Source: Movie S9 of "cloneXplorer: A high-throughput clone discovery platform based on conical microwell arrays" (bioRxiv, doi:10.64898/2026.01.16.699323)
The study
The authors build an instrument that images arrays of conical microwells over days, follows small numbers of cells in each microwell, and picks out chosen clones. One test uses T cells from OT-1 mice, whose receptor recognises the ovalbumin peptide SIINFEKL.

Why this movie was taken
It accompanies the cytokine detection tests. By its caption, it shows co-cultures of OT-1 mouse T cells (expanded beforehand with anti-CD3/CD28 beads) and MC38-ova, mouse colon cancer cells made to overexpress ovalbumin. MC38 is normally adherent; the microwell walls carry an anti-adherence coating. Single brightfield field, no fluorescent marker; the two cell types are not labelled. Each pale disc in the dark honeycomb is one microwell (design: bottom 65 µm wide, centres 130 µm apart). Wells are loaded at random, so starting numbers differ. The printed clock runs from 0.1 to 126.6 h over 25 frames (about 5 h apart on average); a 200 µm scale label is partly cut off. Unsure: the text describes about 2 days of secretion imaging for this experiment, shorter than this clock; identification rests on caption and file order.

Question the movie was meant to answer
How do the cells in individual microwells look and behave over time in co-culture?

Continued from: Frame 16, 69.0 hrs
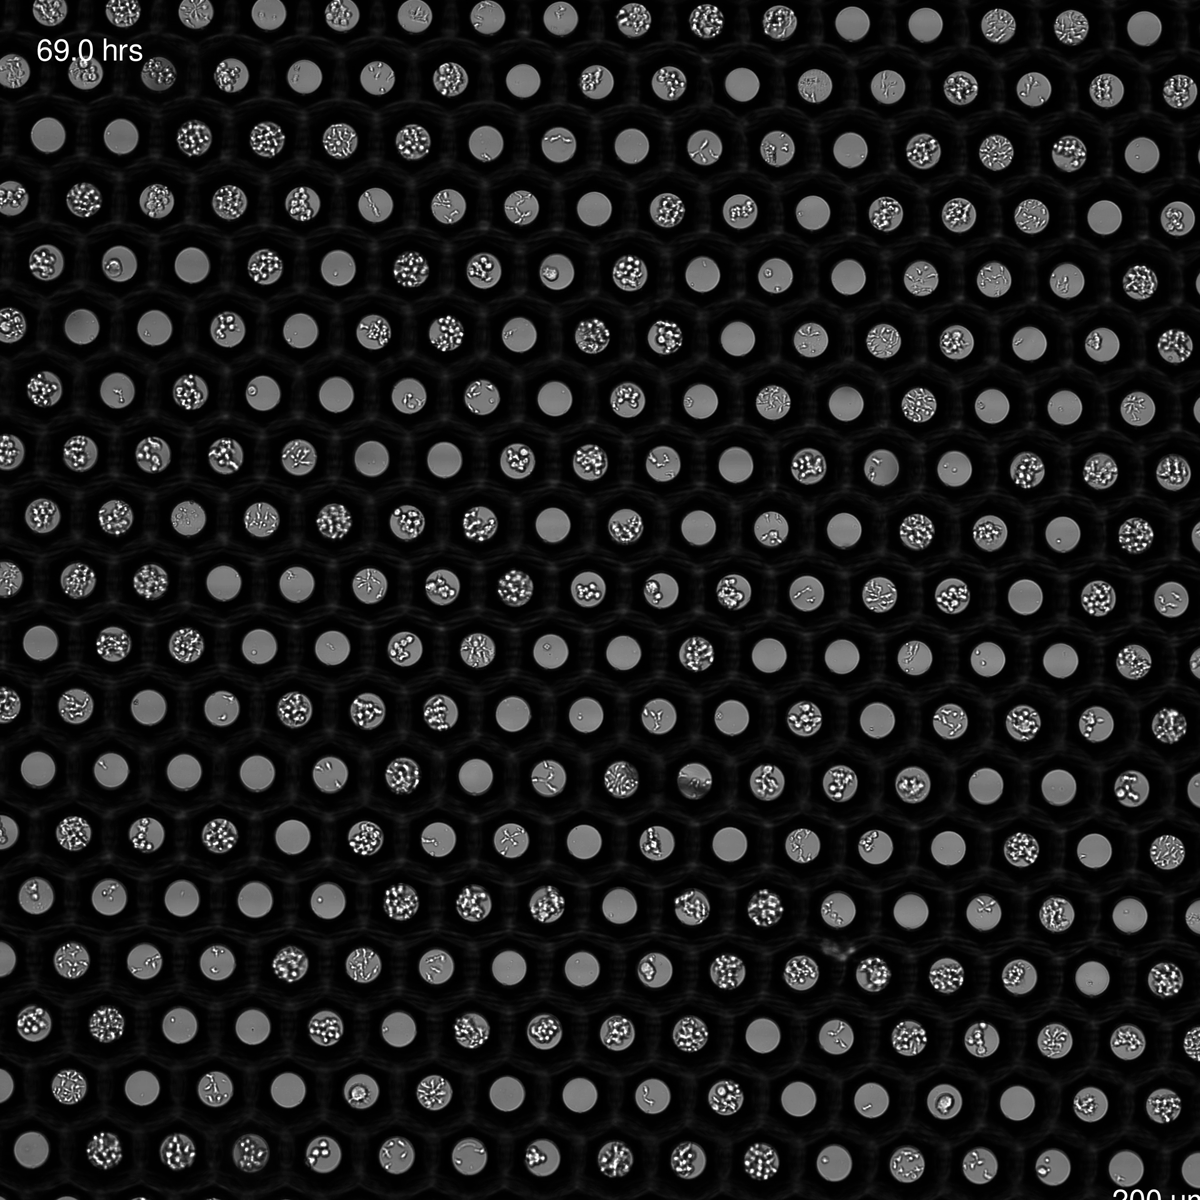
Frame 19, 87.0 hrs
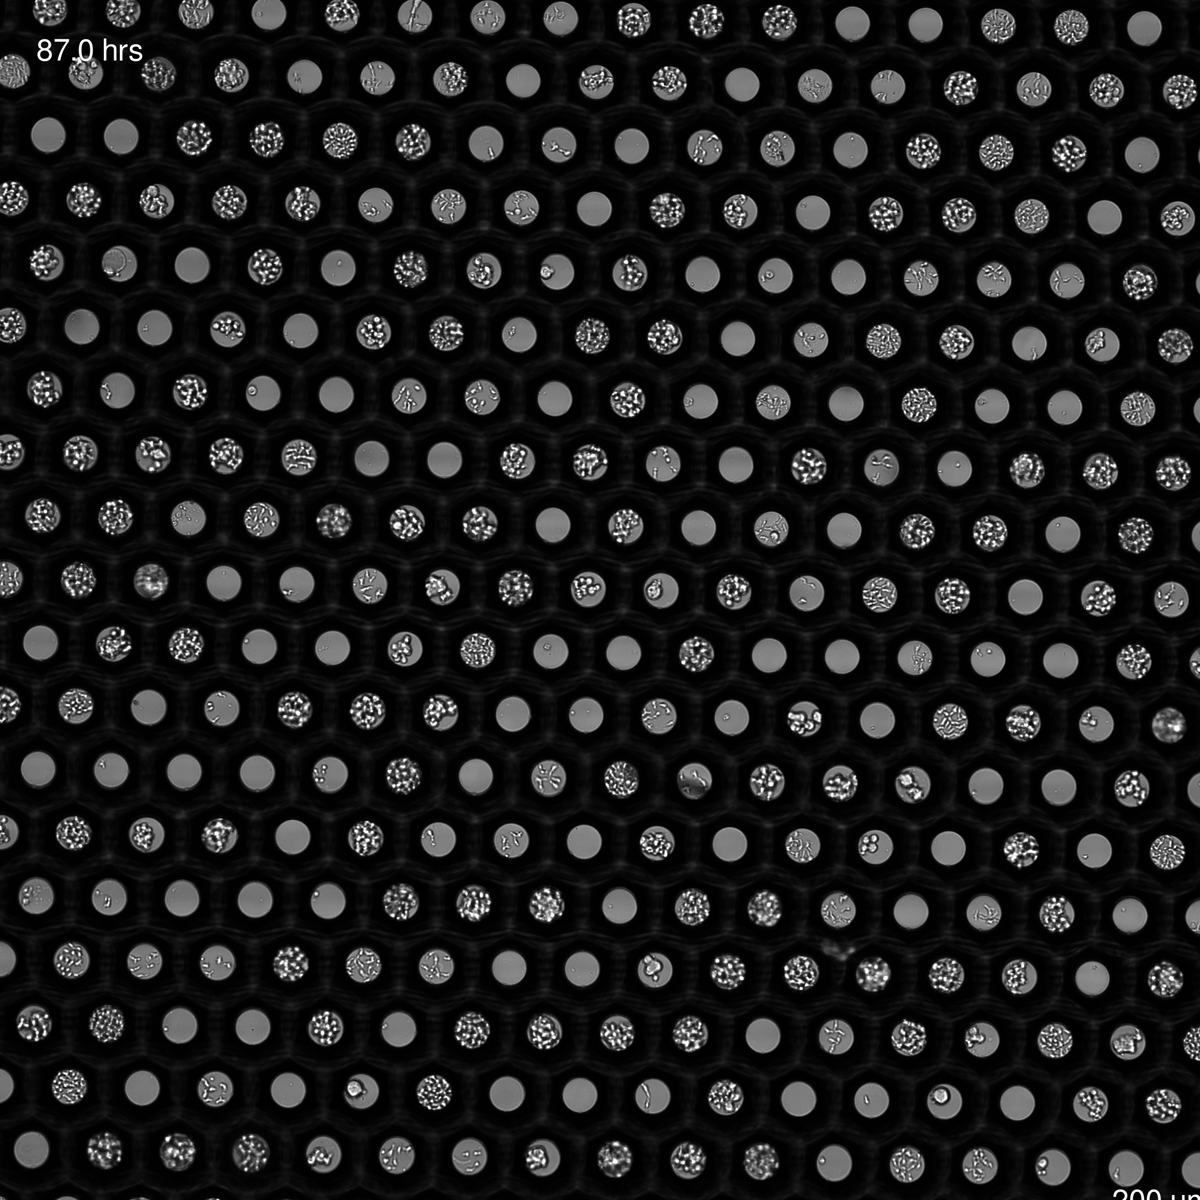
Proliferation continues without array-wide tumour clearance, and the crowded wells now run short of floor. In one well with no obvious large cell, about six elongated cells become roughly fifteen or more packed across the floor. That is a doubling time of roughly 14 h, so these probable OT-1 cells are still cycling steadily. Many lineages that were down to one to three crawling cells at 69 h also gain cells, while a few lone crawlers still do not divide.

Several dense clusters of probable MC38-ova cells lose sharp outlines; their cells have probably stacked upward out of focus, so growth there is now underestimated. Elsewhere clusters become fewer, larger lumps, through adhesion and compaction or through swelling of dying cells.

Losses remain local. One cluster falls from about five cells to two or three. Near the left edge, a lone large body balloons from about 20 to more than 40 µm as a pale, thin-walled disc with a dense granular patch on its rim. The growth is gradual and the thin wall stays intact, which fits fluid filling a blister or a small lumen better than sudden lysis. In another well, small motile cells multiply around one large cell that still looks intact at 87 h, so contact there has not led to death.

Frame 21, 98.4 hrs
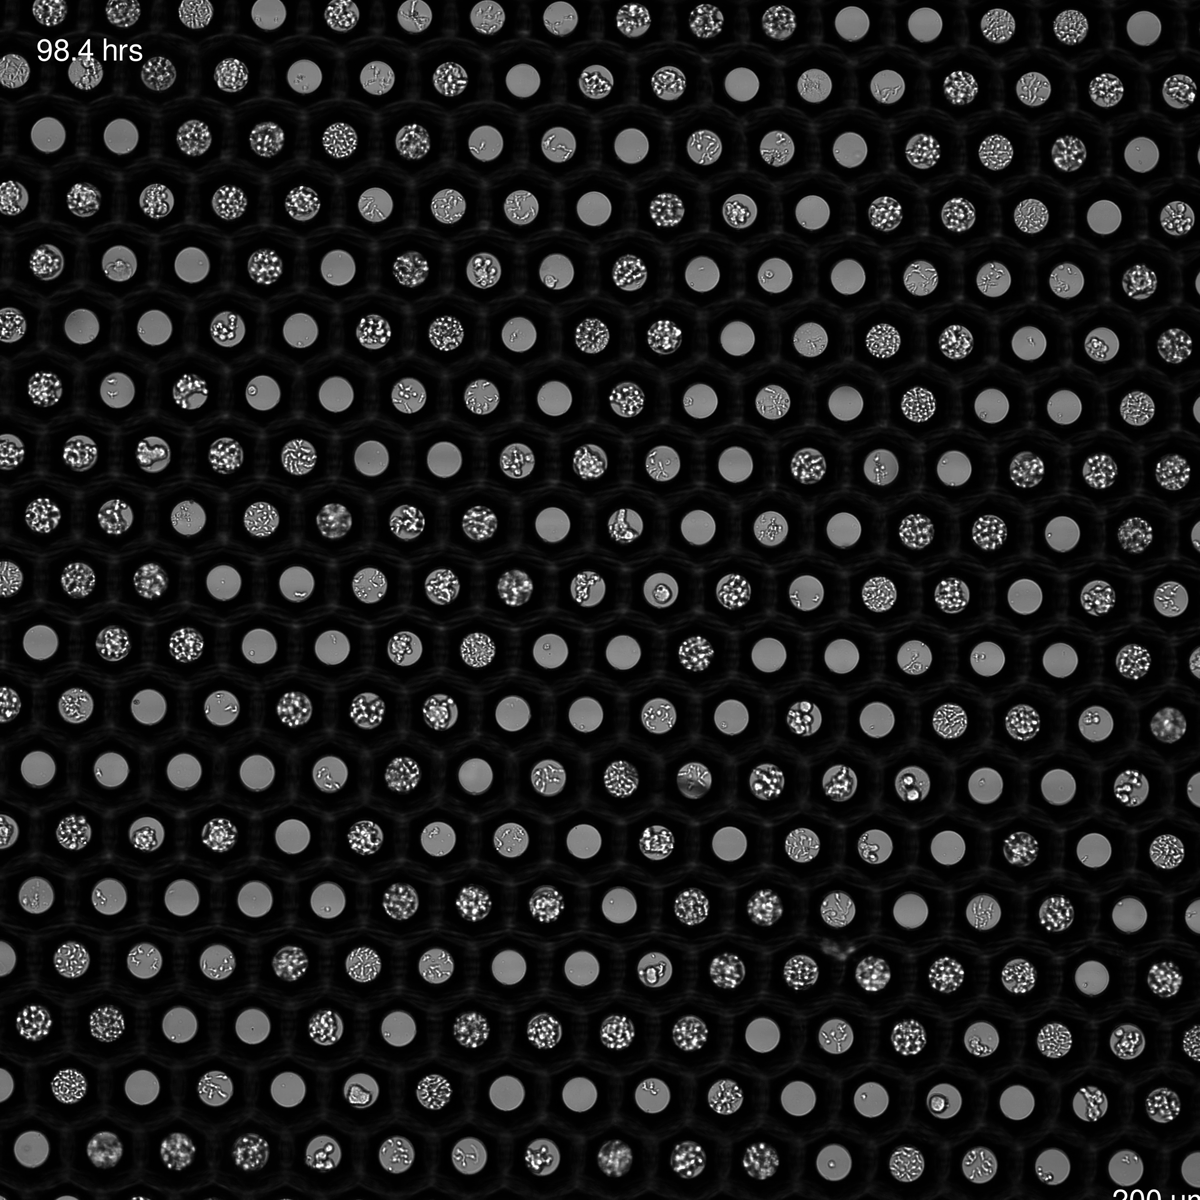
Expansion continues where floor remains, but most crowded wells change little, so division there is probably slowing or hidden by stacking. In two neighbouring wells with no obvious large cell, in the lower right of the array, roughly seven or eight elongated cells become about ten to twelve. These probable OT-1 cells are still dividing and crawling. Elsewhere a few small cells shorten or round up without obvious gain in number, perhaps through falling cytokine support, although rounding before mitosis or a pause could look alike.

Several clusters of probable MC38-ova cells draw in and expose bare floor. One lumpy group resolves mainly into two large, round bodies, while another becomes a smoother lump. Both swelling and cell-cell compaction are plausible. The thin-walled balloon near the left edge is still full at 93 h and partly folds in by 98.4 h, as if fluid had leaked out; this shows loss of volume but does not by itself establish death. In the well where small cells surrounded one intact large cell, that cell can no longer be picked out at 98.4 h and may be hidden or dying. T cell killing remains unproven, and array-wide clearance has still not occurred.

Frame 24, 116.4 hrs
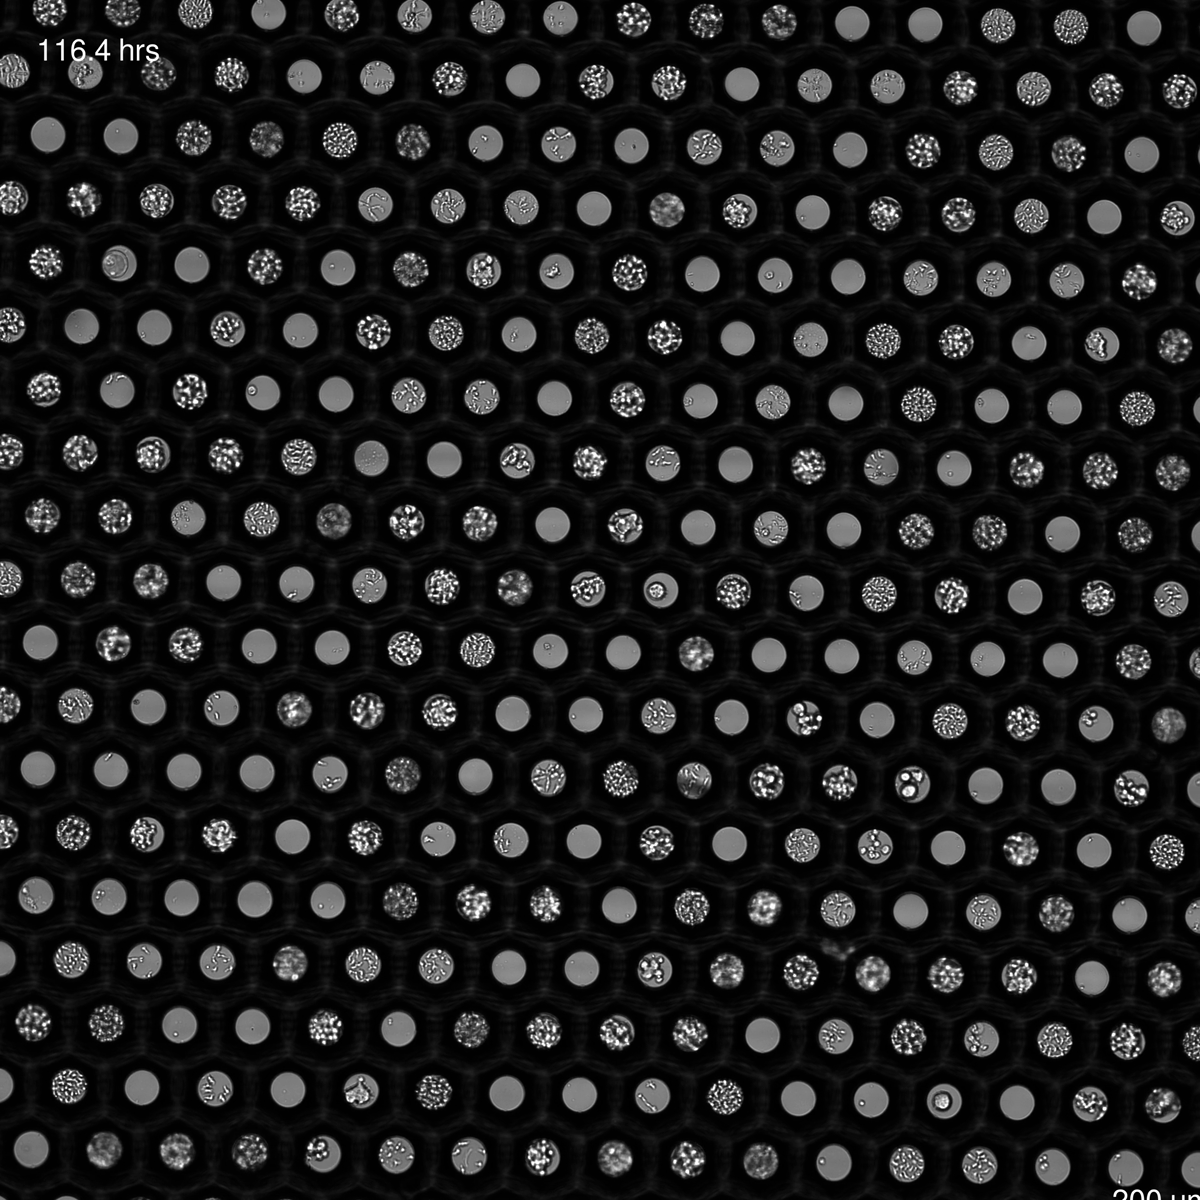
Both lineages are still dividing where floor remains, while full wells are now growing mainly upward. In one well in the right half of the array with no obvious large cell, about seven small, motile cells become roughly ten, and neighbouring wells also fill. These probable OT-1 cells remain proliferative days after loading. Of about 65 wells that held only crawling small cells, only about ten are still at one or two.

In one mixed well in the lower part of the array, large bodies still mingle with small cells at 98.4 h, but by 104.4 h the floor is covered by elongated small cells alone. This fits T cell expansion with killing, though tumour cells could be hidden above the focal plane.

One irregular tumour cluster opens into six or more distinct round cells by 116.4 h; a similar number was visible at 93 h, so it has loosened rather than clearly grown. More crowded wells lose sharp outlines while neighbours stay in focus, which favours stacking, though degenerating cells could add to the blur. The group with two swollen bodies shows three from 110.4 h, by late division or emergence of a hidden cell. Near the left edge, the thin-walled balloon that folded at 98.4 h refills by 104.4 h. Refilling argues against simple lysis and for a resealing, fluid-filled blister or lumen. I see no array-wide tumour clearance.

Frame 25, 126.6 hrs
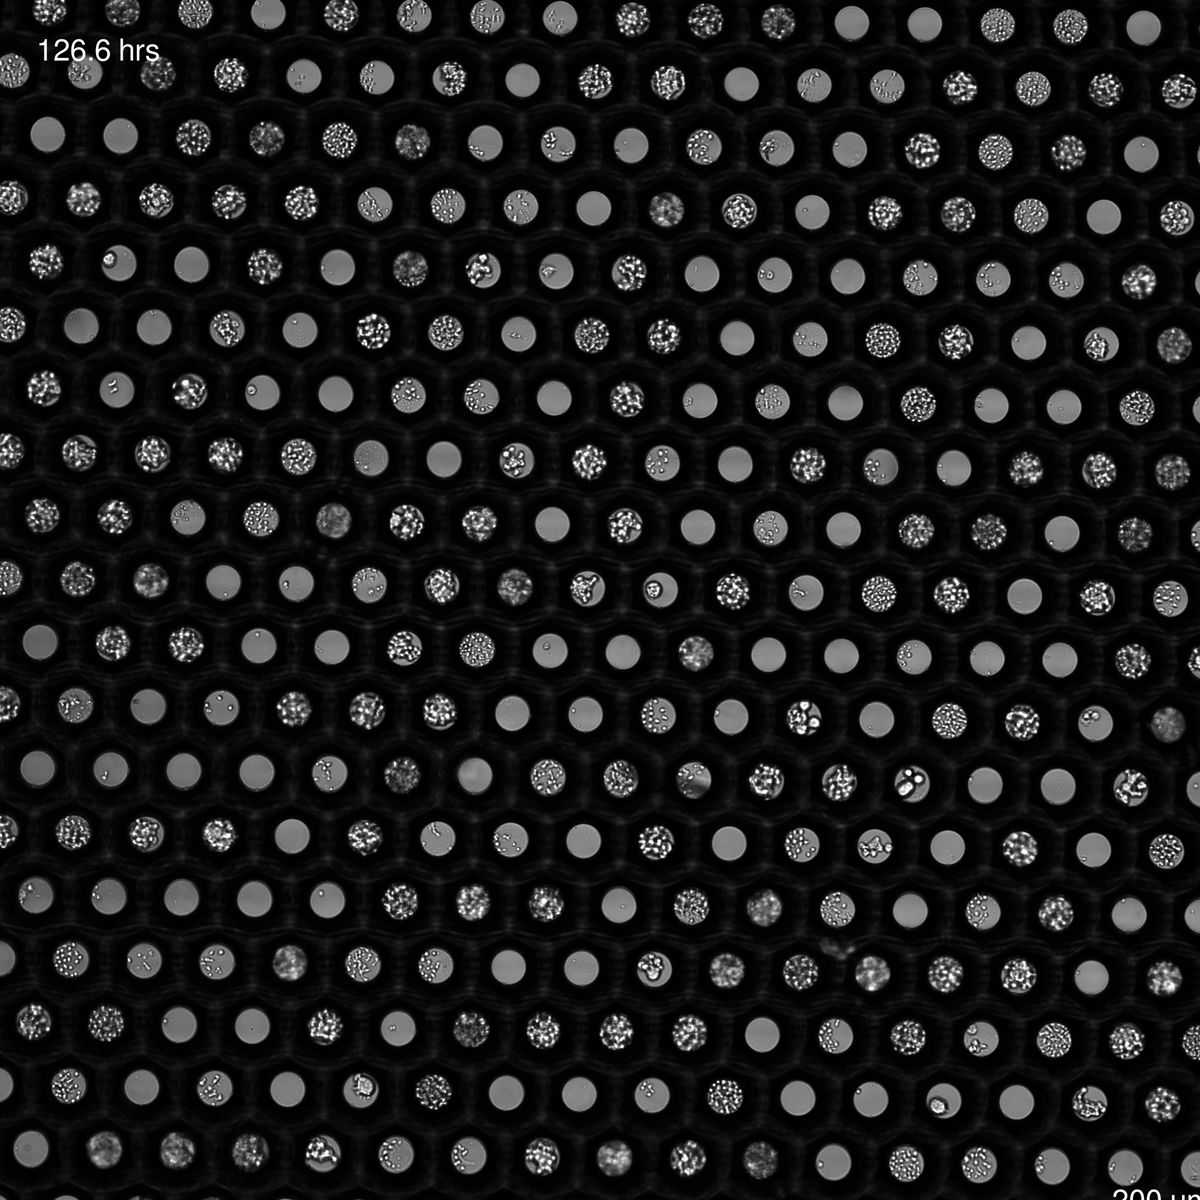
The small motile cells, probably OT-1 T cells, are losing their crawling shape across the array. In sparse and packed wells alike, many elongated cells are now round, bright and separate, usually without a clear gain in number, though a few stay rod-shaped. Their typical length-to-width ratio drops from about 2.1 at 116.4 h to 1.6. Rounding suggests that actin-driven front-rear polarity has broken down. In the sparser wells the cells also lie toward the same side in every case, as passive bodies would settle. Mitotic rounding should be scattered among unsynchronised lineages, so this breadth favours a shared stress, perhaps nutrient or cytokine exhaustion in common medium, or cooling or handling of the plate. Most outlines remain intact, but in a few wells fewer cells lie among small scattered particles, which suggests that some are dying.

Probable MC38-ova clusters mostly persist. The six round cells noted at 116.4 h become an angular group, perhaps by compaction or degeneration, while the balloon near the left edge contracts to a small, dense, bright body, probably after losing its fluid again. Array-wide tumour clearance never appears, and antigen-specific killing remains unproven.

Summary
Each microwell is a small, non-adhesive co-culture in which growth, motility and death set the fate of a few founder cells. Identities are inferred from form: small crawling cells are probably OT-1 T cells, and large round cells are probably MC38-ova. The small cells are present at 0.1 h, and the large ones appear by 2.1 h, probably from a second load or late settling. By 2.1 h most small cells are elongated and crawling, sometimes against large cells. Both populations multiply from 19 to 69 h. The large cells stay clumped, as expected without a surface to spread on, while the small ones disperse across the floor even where no large cell is evident, probably driven by earlier bead stimulation. In most mixed wells the large cells outgrow any killing, but in about six wells they disappear while small cells multiply in their place (19–104 h). By 87–98.4 h crowded wells run short of floor and clusters stack out of focus. By 126.6 h many small cells have rounded, suggesting a shared loss of polarity.

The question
The movie answers this partly. It shows clearly that wells diverge: some stay empty, a few hold one or two crawling cells that do not multiply, many fill with motile small cells, and many grow into dense clusters of large cells (19.0, 69.0 and 98.4 h). It also shows the late rounding of small cells (116.4 against 126.6 h). It gives only suggestive evidence of T cells acting on tumour cells. Large cells are lost in about eleven of roughly 85 mixed wells and in about three of 57 wells that began without small cells, too small a difference to prove killing. In the companion cytokine movie, IFN-γ rings appear in only a few wells by 7 h and a small minority by 51 h, so detectable T cell responses are sparse there too. Unlabelled cells, stacking and intervals of about 5 h hide contacts, and cytokine secretion cannot be seen in brightfield.

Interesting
1. In some mixed wells the large cells vanish and small cells take over: between 39 and 45 h near the top of the array, 57 and 63 h at a giant cell, and 98.4 and 104.4 h in the lower part. This could be killing by OT-1 cells, which in other work often need several hits per target (PMC8410835), or spontaneous death followed by T cell growth into free space. I am fairly confident of the replacement in these wells but not of its cause. A viability dye, labelled T cells, and wells with MC38 lacking ovalbumin or with perforin-deficient OT-1 cells would separate these.

2. Small cells round up across much of the array by 126.6 h and lie toward one side of the sparser wells. This could mean shared nutrient or cytokine exhaustion, cooling or handling, or early death, which scattered particles suggest in a few wells. I am confident of the rounding but not of its cause. Adding fresh medium with IL-2, logging temperature and staining for viability would separate these.

3. Small-cell lineages differ in growth. Most crawling founders expand, some to a dozen or more, but about ten of roughly 65 wells with only such cells stay at one or two through 116.4 h, still crawling. Clone-by-clone division fate is known for OT-1 cells (PMC5121331); uneven bead activation could set it here. Wells with only tiny, round, non-crawling bodies should not be counted as stalled T cells. Division-dye dilution with and without IL-2 would test it.

4. A lone large body near the left edge balloons to over 40 µm by 87 h, folds in by 98.4 h, refills by 104.4 h and is compact at 126.6 h. Refilling argues against simple lysis. It could be a resealing membrane blister on a dying cell, or an epithelial lumen filled by ion and water transport. My confidence in either is low. A membrane dye, a cell-impermeant tracer and blocking chloride transport would distinguish them.

